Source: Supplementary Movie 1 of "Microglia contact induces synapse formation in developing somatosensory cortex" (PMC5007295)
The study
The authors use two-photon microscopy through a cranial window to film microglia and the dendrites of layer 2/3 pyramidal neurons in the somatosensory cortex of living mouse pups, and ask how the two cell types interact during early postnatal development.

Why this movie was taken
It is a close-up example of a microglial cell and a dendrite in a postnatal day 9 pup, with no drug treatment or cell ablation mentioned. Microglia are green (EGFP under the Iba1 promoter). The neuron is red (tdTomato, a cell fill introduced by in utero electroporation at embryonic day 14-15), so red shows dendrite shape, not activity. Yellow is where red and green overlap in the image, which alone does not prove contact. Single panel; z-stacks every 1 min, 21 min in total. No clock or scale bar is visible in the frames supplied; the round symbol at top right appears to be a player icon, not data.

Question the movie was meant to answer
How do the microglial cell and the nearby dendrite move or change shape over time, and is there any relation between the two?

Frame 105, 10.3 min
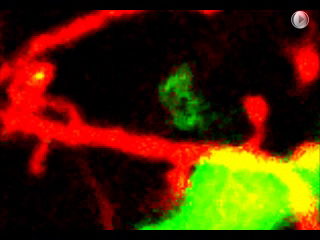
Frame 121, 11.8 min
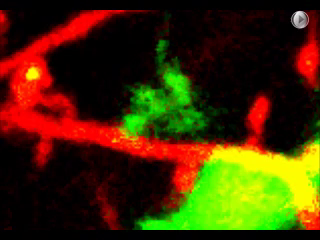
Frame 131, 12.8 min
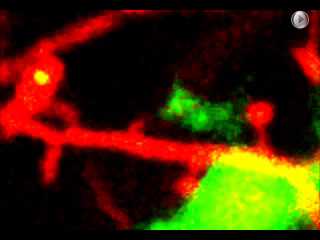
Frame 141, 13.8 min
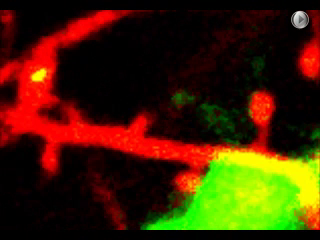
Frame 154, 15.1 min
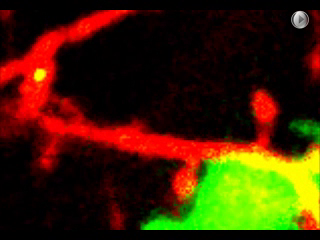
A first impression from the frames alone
A shaft protrusion appears one stack after a microglial process touches that site, lengthens as the process leaves, then collapses. Seen: a gap separates the process from the shaft at 10.3 min. EGFP reaches the shaft at 11.3 min, and at 11.8-12.5 min a compact bright tip lies there with speckled overlap. A tdTomato-filled protrusion stands at that place at 12.8 min. It is longer and thicker at 13.8 min, when the process is nearly gone, and is a low bump by 15.1 min. Established: young dendrites also make filopodia spontaneously, and the background does not say how often here. Inference: touch may act as a brief trigger for local actin assembly, with a delay of about one stack and no need for continued contact. Growth after the process had faded argues against simple pulling during that step. The collapse would mean that touch can start a filopodium without stabilising it. One event cannot exclude chance.

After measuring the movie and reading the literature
Microglial touch precedes a short-lived dendrite sprout
In a living mouse pup, an immune cell of the brain appears to touch a nerve-cell branch for about two minutes and a small sprout then rises at that spot and shrinks again, which is the very event the paper prints as its example, although an earlier touch on the same branch was followed by no sprout.

What cannot be tested comes first. The movie is a projection without raw planes, so contact in depth cannot be checked. It has no calcium or actin signal, and too few touches for a rate. Contact, cause and mechanism therefore stay unproven here.

What is seen is real. About 22 distinct stacks are each held for roughly ten frames. At one site on the upper shaft, microglial EGFP reached the edge in stacks 11 and 12 only (site mean 51 and 161, otherwise 1-2). The red edge there then rose to 15.4 and 19.9 px and fell over 9.3, 8.0, 4.1 and 2.8 px; before touch nothing in the strip exceeded 3.3 px. The process was 19 px away at the first clear protrusion, 31 px away at its greatest height, and undetected one stack later. Colour mixing is excluded because green at the site was back to baseline at greatest red height. The tall neighbouring protrusion stayed in view, so focus loss alone is unlikely for the first drop.

The wider count is less flattering. A second touch, at stack 6, put EGFP of 159 on the shaft at X 165-185, and no protrusion above 1.9 px followed in the next four stacks. So 1 of 2 upper-shaft touches was followed by a protrusion. Beside the tall protrusion, a red strand overlapped by EGFP was lost, from 26.9 to 1.6 px between stacks 3 and 7. Touches on the existing lower protrusion could not be scored.

The timing also needs correction: the protrusion is clear two stacks after first touch, one after fullest touch, and the collapse is gradual. Chance, attraction to a prepared site and pulling all remain open. Growth after departure argues against pulling only in the last, small step.

The paper settles novelty. Figure 1b prints this event with an arrow at the contact. The text gives 45% formation at contacts, 6-9% elsewhere, and a median latency of 3 min; 1 of 2 is unsurprising against that. About 75% of filopodia are lost within 60 min, and lifetime under anaesthesia is 7.9 min. Supplementary Figure 1 shows that contacts of only a few minutes can be followed by filopodia, and Figure 6a draws the process leaving as the protrusion forms. The one other movie shows growth after departure, without collapse. Weinhard 2018 reports related contact-linked filopodia in slices. What is left unprinted is the fate of this one filopodium, which the published lifetimes predict.

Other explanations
1. Chance, about 20-25%. For: filopodia form without contact at 6-9%, and 1 of 2 touches led to nothing. Against: the only new protrusion scored on the free upper shaft arose within 4-7 px and two stacks of a touch. With one event no rate can be tested.
2. Microglia attracted to a site already preparing a filopodium, about 15%. The authors raise it and favour de novo induction. No red rise above about 3 px beforehand; hidden signalling cannot be seen.
3. Mechanical pulling during withdrawal, about 20% as a contributor. The protrusion stands out as the process moves up and right; Weinhard 2018 names tension as possible. Growth of 4-5 px with a 31 px gap argues against pulling only in that last step, and a faint strand of process is not excluded.
4. Tilt or focus change revealing an existing protrusion, about 10%. Against: no protrusion above noise in 11 earlier stacks and the tall protrusion staying visible.
5. Colour mixing or repeated frames, under 3%: site EGFP was 1 grey level when red was highest.

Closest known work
PMC5007295 (opened) is the nearest: the source, same event and inference, with non-contact controls. Left as new: only this filopodium's shrinkage after 3 min, expected from its Figs 1e and 2f.
PMC5964317, Weinhard 2018 (opened): hippocampal slice cultures; contacts of 4.2 min; transient spines 13% in contacted, 0% in uncontacted; shaft filopodia at or near contact in 4 of 31; tension suggested. Differs in tissue and mostly spine-head filopodia.
PMC9946443, eLife 2023 (opened): adult hippocampus, shaft contacts associated with spine gain over 2 days. Differs in age and time scale.
PMC7470825 (search abstract only): filopodia from spine heads or boutons after photodamage in adults.

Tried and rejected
My first draft said the protrusion arose at the only touched place; widening the strip to X 225 showed a second upper-shaft touch with no protrusion, so that claim is withdrawn. The draft also called this contact's brevity unprinted; Supplementary Fig. 1 shows otherwise.
Invalid measures: in a check the fit failed on the right (X above 140 at stack 11, above 165 at stacks 17-19), and the left bin X 75-95 (up to 11 px) contains the loop. Touches on an existing lower protrusion (X 140-165, stacks 5-7 and 17-21, EGFP to 252) could not be scored because it merges with the shaft. A weak EGFP value of 22 at X=117 in stack 4 is unexplained and was followed by no protrusion there.
Registration on single moving protrusions was inconsistent and not used. Right-flank shaft thickness was contaminated by the soma. The first 3 min of Movie 2 were unusable as baseline.

